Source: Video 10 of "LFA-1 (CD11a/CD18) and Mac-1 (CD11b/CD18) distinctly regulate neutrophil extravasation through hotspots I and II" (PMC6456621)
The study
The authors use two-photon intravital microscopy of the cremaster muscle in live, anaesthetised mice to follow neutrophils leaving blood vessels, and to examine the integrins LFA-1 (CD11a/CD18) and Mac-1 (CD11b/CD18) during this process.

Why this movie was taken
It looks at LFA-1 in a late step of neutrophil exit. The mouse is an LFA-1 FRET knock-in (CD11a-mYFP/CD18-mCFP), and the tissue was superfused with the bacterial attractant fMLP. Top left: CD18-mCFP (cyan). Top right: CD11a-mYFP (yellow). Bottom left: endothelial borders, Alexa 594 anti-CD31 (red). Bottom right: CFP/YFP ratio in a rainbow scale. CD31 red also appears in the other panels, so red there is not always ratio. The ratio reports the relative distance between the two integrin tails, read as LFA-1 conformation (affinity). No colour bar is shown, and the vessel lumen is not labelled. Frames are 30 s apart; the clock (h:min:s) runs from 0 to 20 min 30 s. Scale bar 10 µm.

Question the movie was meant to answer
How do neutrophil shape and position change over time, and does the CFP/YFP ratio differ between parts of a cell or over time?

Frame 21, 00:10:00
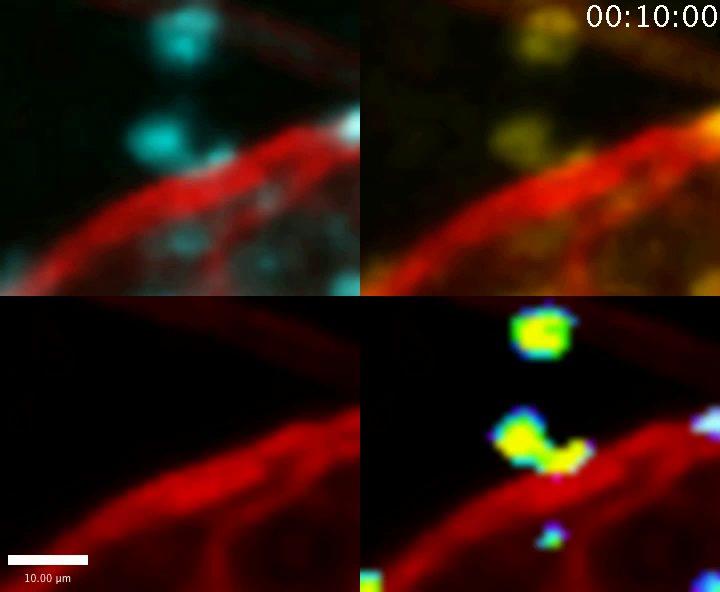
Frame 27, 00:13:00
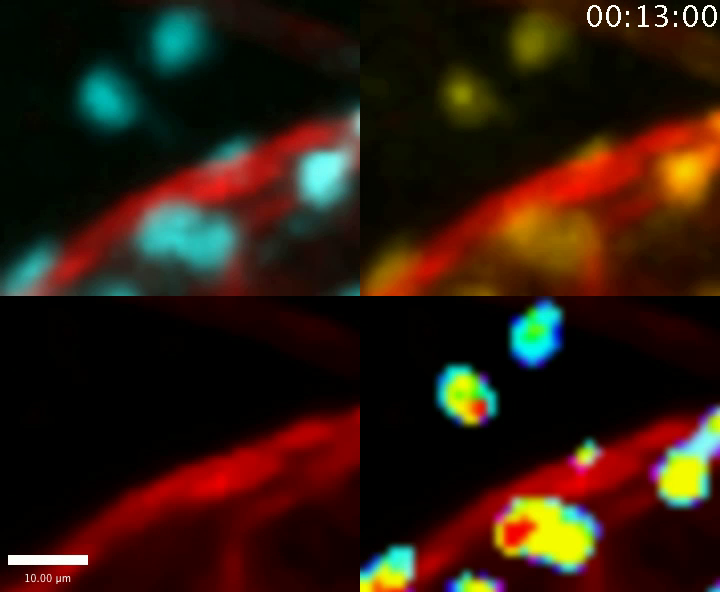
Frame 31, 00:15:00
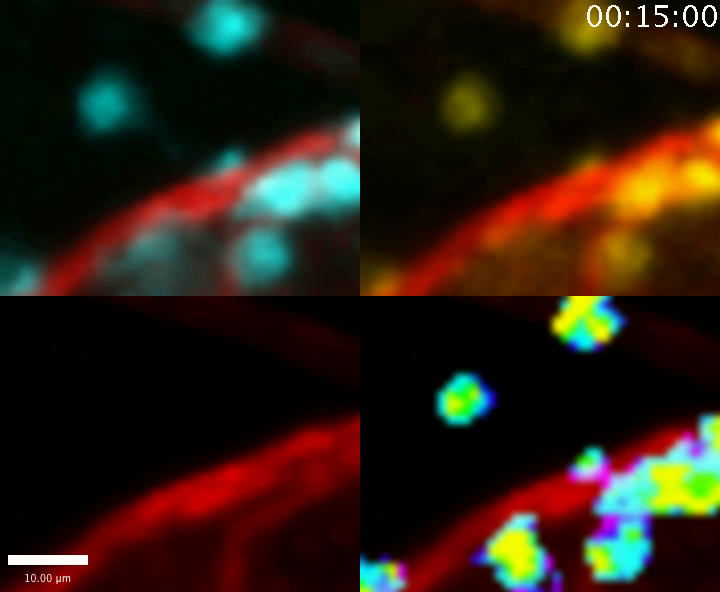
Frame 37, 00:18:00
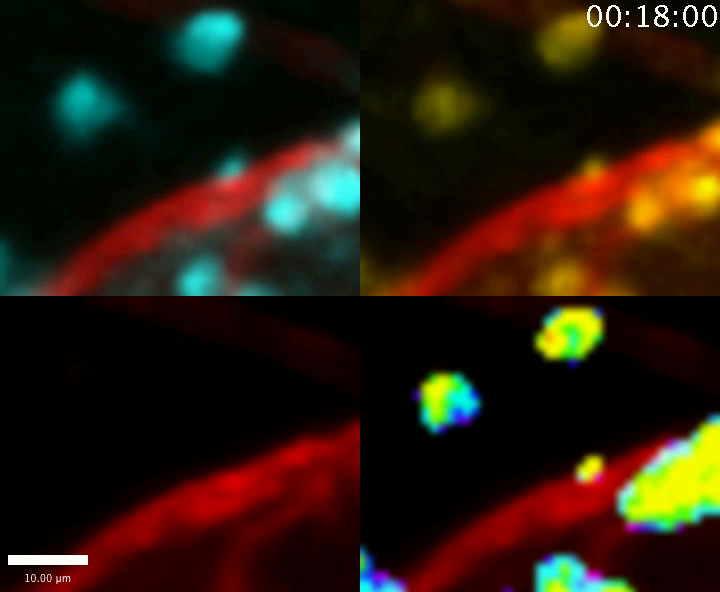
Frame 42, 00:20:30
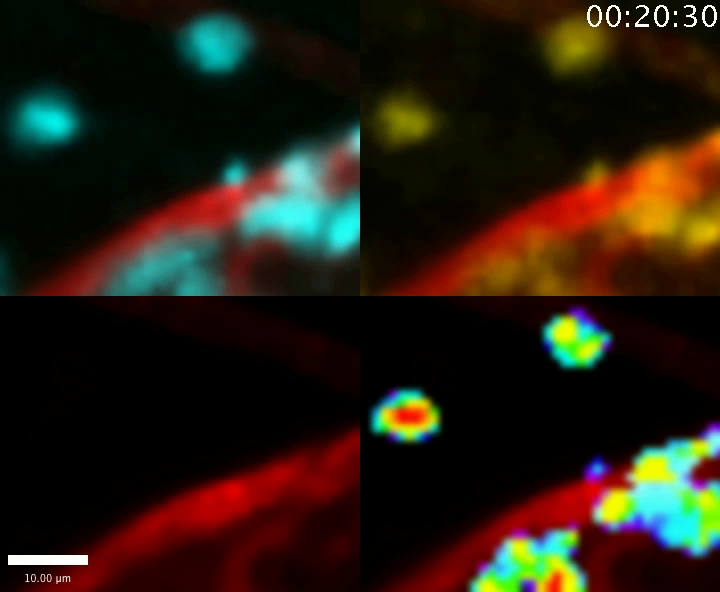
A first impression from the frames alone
The exiting neutrophil very probably leaves an LFA-1-bearing remnant on the venule. Seen: a CD18-mCFP and CD11a-mYFP knob stays at the same wall site after the last faint bridge to the body (15:30) is lost, while the body ends about 24-25 µm away with no tail. The remnant looks smaller and mostly lower in ratio by the end. Known: leukocytes can shed uropod material and migration trails. Inferred: release here occurred by breakage rather than de-adhesion, leaving membrane and integrin at the exit site that could mark it, signal to the endothelium or affect junction resealing.

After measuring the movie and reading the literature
Exiting neutrophil leaves its tail tip behind
In one white blood cell crawling away from a small vein in a live mouse, a roughly 3 µm piece of its rear, carrying both halves of the adhesion molecule LFA-1, appears to stay stuck to the vessel wall for the last five minutes filmed, a kind of shedding this laboratory had already described.

Whether the piece is truly cut off cannot be settled here: depth continuity, a membrane dye and bleaching of the body are all missing. What follows concerns one cell.

A neutrophil leaving an inflamed venule is held last by its rear. Here the body moves off, springs back, and moves off again, while a small bright knob stays on the tissue side of the wall. After correcting for panning, the knob keeps one wall site to within about a micrometre in 30 of 30 frames from 6:00 to 20:30. The bridge is strong until 11:00, fades almost to background from 11:30, shows once more at 15:30, and is undetectable in 10 of 10 later frames. In those frames the body carries a free tail that swings sideways and finally shortens. The centres end 24.6 µm apart. The tip-to-knob gap wavers at 9-14 µm and widens clearly only in the last two frames. The knob carries CFP and YFP and loses no measurable CFP; the first reader's 'smaller' is mainly rounding up.

The earlier joined frames and the return of the body argue that knob and body were one cell. Separation of the uropod tip is the best reading (0.78). A hidden tether is the main rival, since the bridge had vanished and reappeared before. Breakage rather than regulated release is untested, as are marking of the site, signalling and resealing.

The lower ratio is weaker. It is visible in the ratio panel, with two late exceptions, but it preceded separation, and the separate channels differ by only about 10%. Small size and CD31 overlap could produce it.

No second case was found in five other movies. The one testable exit, in Video 12, left no residue visible by eye, so deposition is not shown to be the rule. Video 11 ends with the cell still elongated; in Video 7 followers occupy the site.

The biology is known. The source paper says its laboratory had already reported LFA-1-dependent microparticle deposition at the tail, and mentions 'tiny cell body detachment'. Fig. 5a arrows this knob at 9:30 as the high-affinity trailing edge. The text's 'finally retracted' does not fit this cell's later frames. Detached neutrophil trails and wall fragments are also described in PMC7806483 and PMC13694715. What remains is a single clear example with both LFA-1 subunits in view: a modest caution on the paper's wording.

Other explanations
1. Thin or out-of-plane tether still present at the end (0.12). For: the bridge was undetectable or nearly so in frames 24 and 27-31 but back in frame 32. Against: absent in 10 of 10 later frames, with a free tail pointing away from the knob and a final gap of 20 µm.
2. Knob belongs to another cell in the wall, or is an older deposit the neutrophil touched (0.08). For: a bright tip is at the wall from the first frame, and the site is not seen before this cell came. Against: it is the end of the elongating cell, only about 3 µm across, and fixed with no body of its own.
3. Bleed-through from CD31 or luminal cells (0.02). Against: neighbouring wall is dark and the knob persists as luminal cells change and CD31 halves.
4. For the ratio sub-claim only: lower ratio is a small-object or CD31-overlap effect rather than lower affinity (about 0.65). The separate panels differ by only about 10%, and the knob was already below the body in the ratio panel before separation. No size-matched control was run.

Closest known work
Nearest that I opened: PMC7806483 (passages): elongated uropods of migrating neutrophils detach and leave integrin-dependent trails carrying CD18; it credits Lim et al. 2015 Science (not opened) with CXCL12-bearing detached tails. Same process; its imaging is on fibronectin, not a venule.
PMC13694715 (passages): intravital; neutrophil fragments about 2 µm in radius in venules, and deposits with retained tails in the sub-endothelial space, more in Gpr84 knockouts. Same kind of deposit in vivo; no LFA-1 FRET.
PMC10431918 (passages): delayed uropod detachment and elongation; no fragment in the passages read.
Hyun et al. 2012 J Exp Med (PMC3405502): tried, not open. By the source paper's account it reported LFA-1-dependent deposition at the tail, same laboratory.
Left as new: only that one such piece is followed on the outer wall through separation with both LFA-1 subunits visible.

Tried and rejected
Whole-image phase correlation was unreliable (sliding along the wall, panning), replaced by chained template matching. 'Remnant shrinks' as loss of material: rejected, area falls but integrated CFP does not. 'Bridge lost at 15:30': softened, it was already undetectable or nearly so in frames 24 and 27-31. Automatic body picking sometimes chose a neighbouring cell (for example frames 25-26), so body values there are approximate. Control wall sites in early frames overlap the cell itself and were not used. Not run: a size-matched control for the ratio.

